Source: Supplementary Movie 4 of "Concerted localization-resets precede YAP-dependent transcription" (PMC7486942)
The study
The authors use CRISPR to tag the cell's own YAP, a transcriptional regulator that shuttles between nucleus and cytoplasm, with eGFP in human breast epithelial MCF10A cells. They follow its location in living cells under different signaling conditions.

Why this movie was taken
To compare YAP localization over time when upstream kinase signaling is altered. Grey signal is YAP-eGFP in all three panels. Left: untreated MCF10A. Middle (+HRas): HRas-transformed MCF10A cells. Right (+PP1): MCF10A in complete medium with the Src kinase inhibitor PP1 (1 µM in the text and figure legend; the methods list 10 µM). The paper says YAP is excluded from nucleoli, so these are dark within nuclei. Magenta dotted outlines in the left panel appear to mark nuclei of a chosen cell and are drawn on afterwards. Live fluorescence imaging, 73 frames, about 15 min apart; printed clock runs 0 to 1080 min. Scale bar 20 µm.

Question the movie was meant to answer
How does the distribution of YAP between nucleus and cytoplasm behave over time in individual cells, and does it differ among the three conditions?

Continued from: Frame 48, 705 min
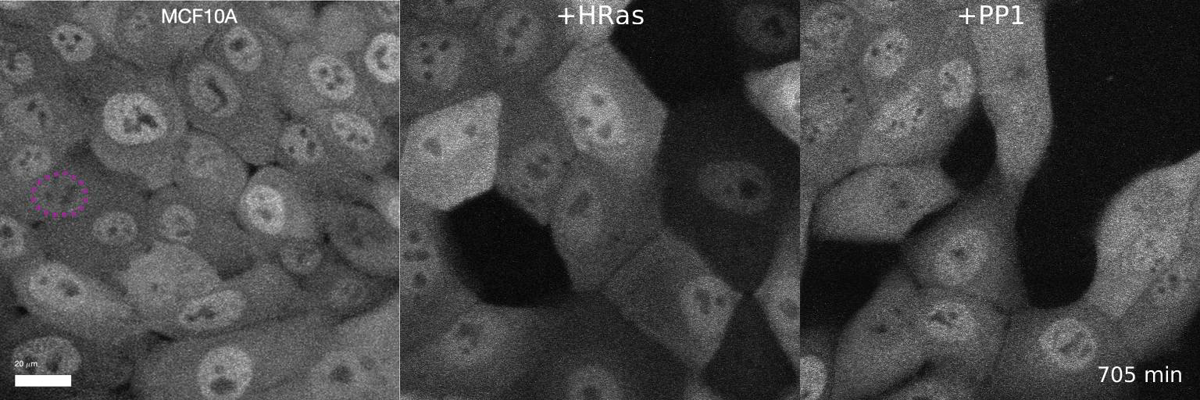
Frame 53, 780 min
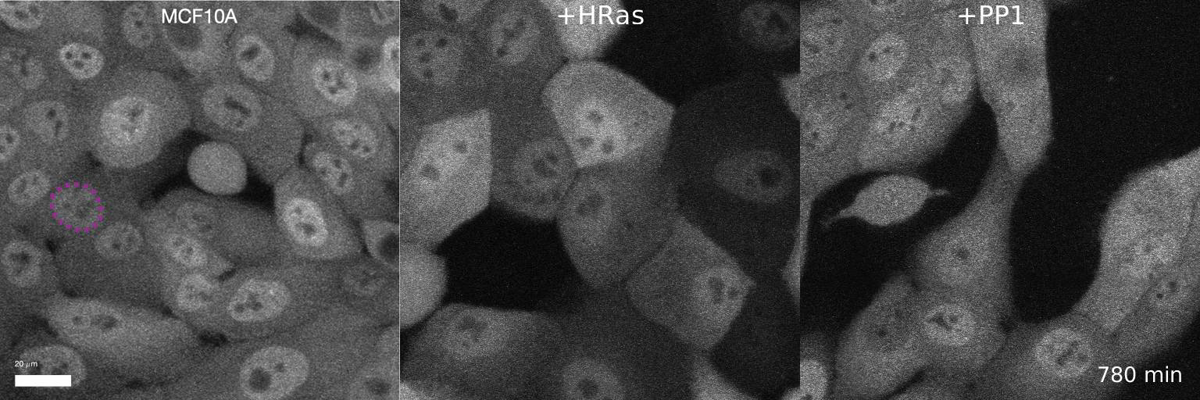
The outlined untreated cell now concentrates YAP in its nucleus. Level with the cytoplasm at 705 min, the nucleus is about 1.25 times brighter by 735 and 1.3 times by 780, brightening while the surrounding cytoplasm stays dim and the cell stays spread. Renewed import or TEAD retention would fit; nothing here reports the cause.

Other untreated cells keep cycling. The lobed cell's paired daughters show small nuclei by about 735, with modest enrichment and clear nucleoli by 780. Above them, the cell whose nucleus had faded becomes a teardrop at 765 and a sphere with even YAP at 780, probably entering mitosis, though the fading began long before rounding. One older daughter between them loses nuclear contrast while staying spread, whereas the bright nucleus beside the sphere stays enriched.

In PP1, the nearly balanced cell bordering the gap shows a nucleus dimmer than its cytoplasm at 720–750, then becomes a tethered spindle by 765, through mitotic rounding or detachment. The adjacent nucleus, long enriched, fades from about 735, and the free-edge nucleus is now dimmer than its cytoplasm.

An HRas cell at the field's edge loses its nucleus by 735 and rounds, probably mitotic. Another HRas nucleus approaches its cytoplasm's level without rounding.

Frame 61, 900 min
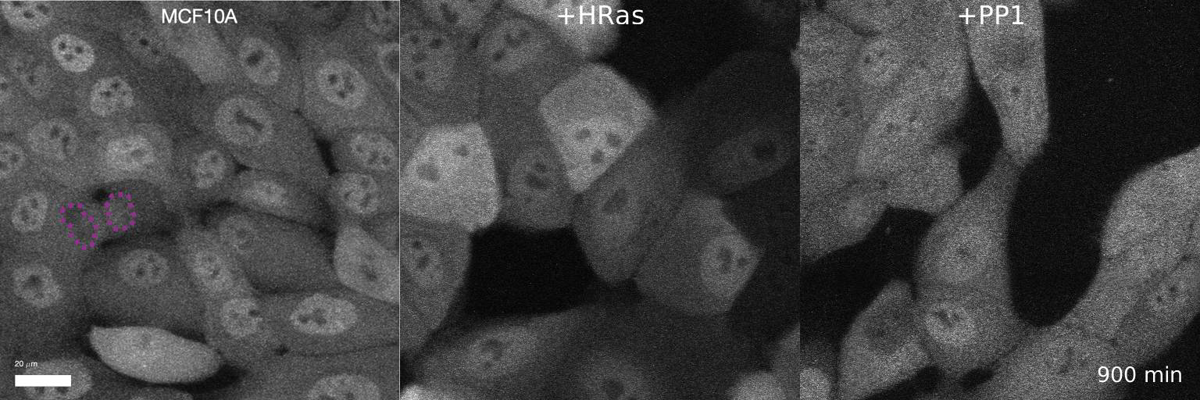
Untreated cells pass through mitosis close together, and YAP gradients return unevenly. The sphere cleaves at 795 min; its daughters flatten by 825, one regains a nucleus by 840 and the other is clearly enriched by 885. The large bright-nucleus cell beside it loses its nucleus by 795, becomes two rounded daughters by 825 and shows nuclear enrichment again by 885. The outlined cell enters mitosis from its enriched state: still about 1.3 times its cytoplasm at 795, it rounds by 825–840, is even by 855 and has divided by 870. Its two outlined nuclei are near balance at 900. Below, another cell contracts into an even spindle by 900, possibly entering mitosis.

The strongly enriched interphase nucleus near the first division fades between about 825 and 885 without rounding. Net export or lost retention would fit, as would defocus.

The PP1 spindle was dividing: it rounds, becomes ragged at 840 and forms two bodies by 855, which spread against neighbours. Several other PP1 nuclei lose contrast, and two are now dimmer than their cytoplasm, which defocus alone would not produce, while one stays enriched. The rounded HRas cell at the field's edge probably divides by about 795–810, and nucleoli return by 825.

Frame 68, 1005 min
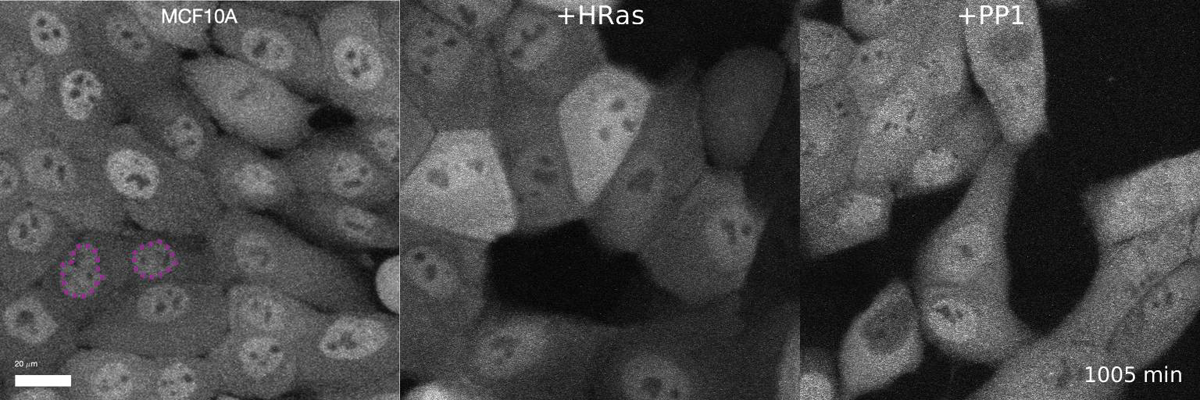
Untreated cells keep dividing and rebuilding YAP gradients. The outlined sisters do so one after the other: the first is about 1.5 times its cytoplasm by 930–945 min, the second still nearly level then but about 1.4 times by 975. Both are clearly enriched at 1005. Their cytoplasm is thin and dims as they spread, which exaggerates the ratio, yet the nuclei themselves also brighten, so import or retention has probably resumed. The spindle-shaped cell rounds to a teardrop at 915, cleaves by 930 and spreads by 960; both daughters have modestly enriched nuclei by 1005, with nucleoli visible. Above, a large cell with an elongated nucleolus contracts from about 960 and loses most of its nuclear contrast by 1005, probably approaching envelope breakdown, though a faint nucleus remains.

A dim HRas cell loses its nucleus around 975, then contracts into an even oval by 1005, probably mitotic.

In PP1, two nuclei at the lower edge of the sheet, perhaps daughters of the earlier spindle, brighten above their cytoplasm from about 945–960. Two other cells have nuclei dimmer than their cytoplasm, one more distinctly by 1005, and one below the sheet stays about 1.4 times enriched. The longer-lived nuclei I can follow are all less enriched than at the start, so under Src inhibition the shift is toward the cytoplasm but differs in size from cell to cell.

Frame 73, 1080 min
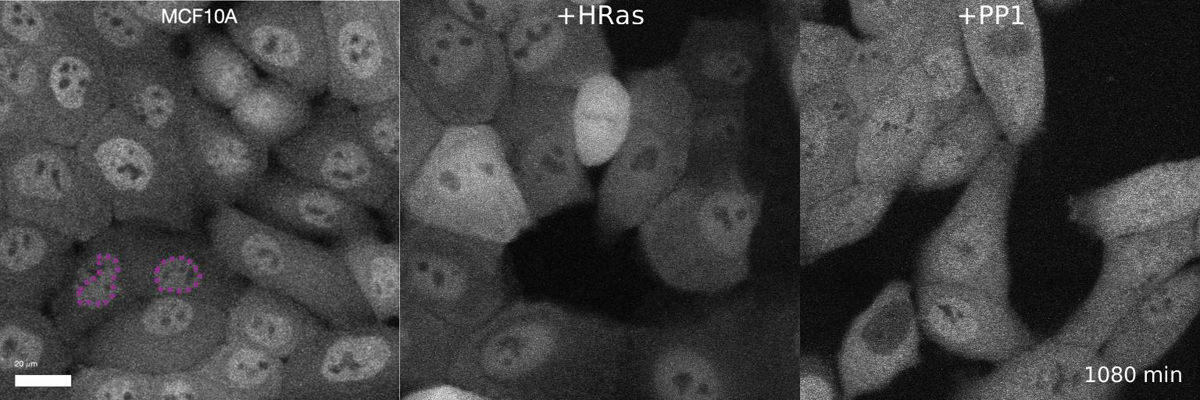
Mitosis again resets YAP's balance in single cells. The untreated cell with the elongated nucleolus did enter mitosis: its last nuclear contrast is gone by 1020 min, it rounds by 1050, and two daughters are present by 1065. By 1080 they flatten with brighter centres, which could be thicker cell bodies or early nuclear import. Adjoining interphase nuclei stay enriched even as the dividing cell pulls away, so losing that contact did not quickly expel YAP.

The dim HRas oval divides by about 1035, and its daughters regain nucleoli with little enrichment by 1080. A bright HRas neighbour keeps its nucleoli until 1050, then contracts into an even oval. The faint dark band across it at 1080 is probably a metaphase plate excluding YAP.

In PP1, the two nuclei that had brightened lose contrast again, through export or defocus, while the nuclei dimmer than their cytoplasm stay so. The outlined untreated sisters go the other way: by 1080 both nuclei are at least 1.5 times their thin cytoplasm, as enriched as their neighbours', so the lineage that began dimmer than its cytoplasm now holds YAP in both nuclei.

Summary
YAP shuttles through nuclear pores, so each cell's balance reflects import, export and retention, which from other work respond to LATS, Src and adhesion. Untreated cells go from sparse to a crowded sheet, partly through field drift, yet most nuclei are still about 1.2–1.9 times their cytoplasm at 1080 min. Individual cells swing: one nucleus fades by about 240 to 300 min and recovers by 345, another fades at 825 to 885 without rounding, and the outlined nucleus drops below its cytoplasm at 645 to 675 and rises to about 1.3 times it by 735. Mitosis makes YAP nearly even, probably because the envelope breaks down. Enrichment often returns within 30 to 75 min of division, but not in every cell.

HRas cells divide repeatedly, and the five interphase nuclei I could follow slide gradually from about 1.6–1.8 toward 0.9–1.3. PP1-treated cells start mostly enriched. One striking nucleus loses most of its contrast between 90 and 270 min, and others follow from about 480. By 1080 min some are nearly even and at least two are clearly dimmer than their cytoplasm, while one stays enriched. PP1 cells still divide, at about 240 to 255 and 840 to 855 min.

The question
The movie answers this partly. Untreated cells fluctuate individually around modest nuclear enrichment, in both directions and often without division; the outlined cell passes from below to above balance in about an hour, opposite changes in nucleus and cytoplasm making defocus unlikely. Another highlighted untreated cell in the same study swings similarly. HRas and PP1 nuclei instead mostly drift downward: HRas toward balance, PP1 in some cells through balance to nuclei darker than cytoplasm (compare 0, 405, 705 and 1080 min). That inversion cannot come from defocus alone and fits reduced Src activity favouring net export. However, when the drug was added is unknown, and cell height and density vary. In the study's longer density movie, packed untreated nuclei become dark while HRas nuclei do not, so crowding here has probably not reached that point. One field per condition and a few hand-followed nuclei cannot establish the differences firmly.

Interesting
Four nuclei in one apparently shared cytoplasm stay similarly enriched while an untreated cell migrates (150 to 405 min). YAP balance may be set by the whole cell's cytoplasm. I am fairly sure of the similarity, less of the cause. Fusing cells with high and low nuclear YAP and tracking each nucleus, with a membrane marker, would test it.

The outlined cell excludes YAP at 660 to 675 min, re-enriches by 735, divides by 870, and both sisters become enriched by 975. Low nuclear YAP is therefore a passing state, not one fixed through the lineage. I am confident of the swing; that it is tied to approaching mitosis is a guess from one cell. Cell-cycle and calcium reporters alongside YAP, over many cells, would test it.

HRas cells differ widely in total YAP brightness, and bright and dim cells both divide. Abundance and localization may be regulated separately. I am moderately sure of the difference, though cell thickness contributes. Whole-volume YAP measurement with TEAD reporter imaging would test whether abundance affects output.

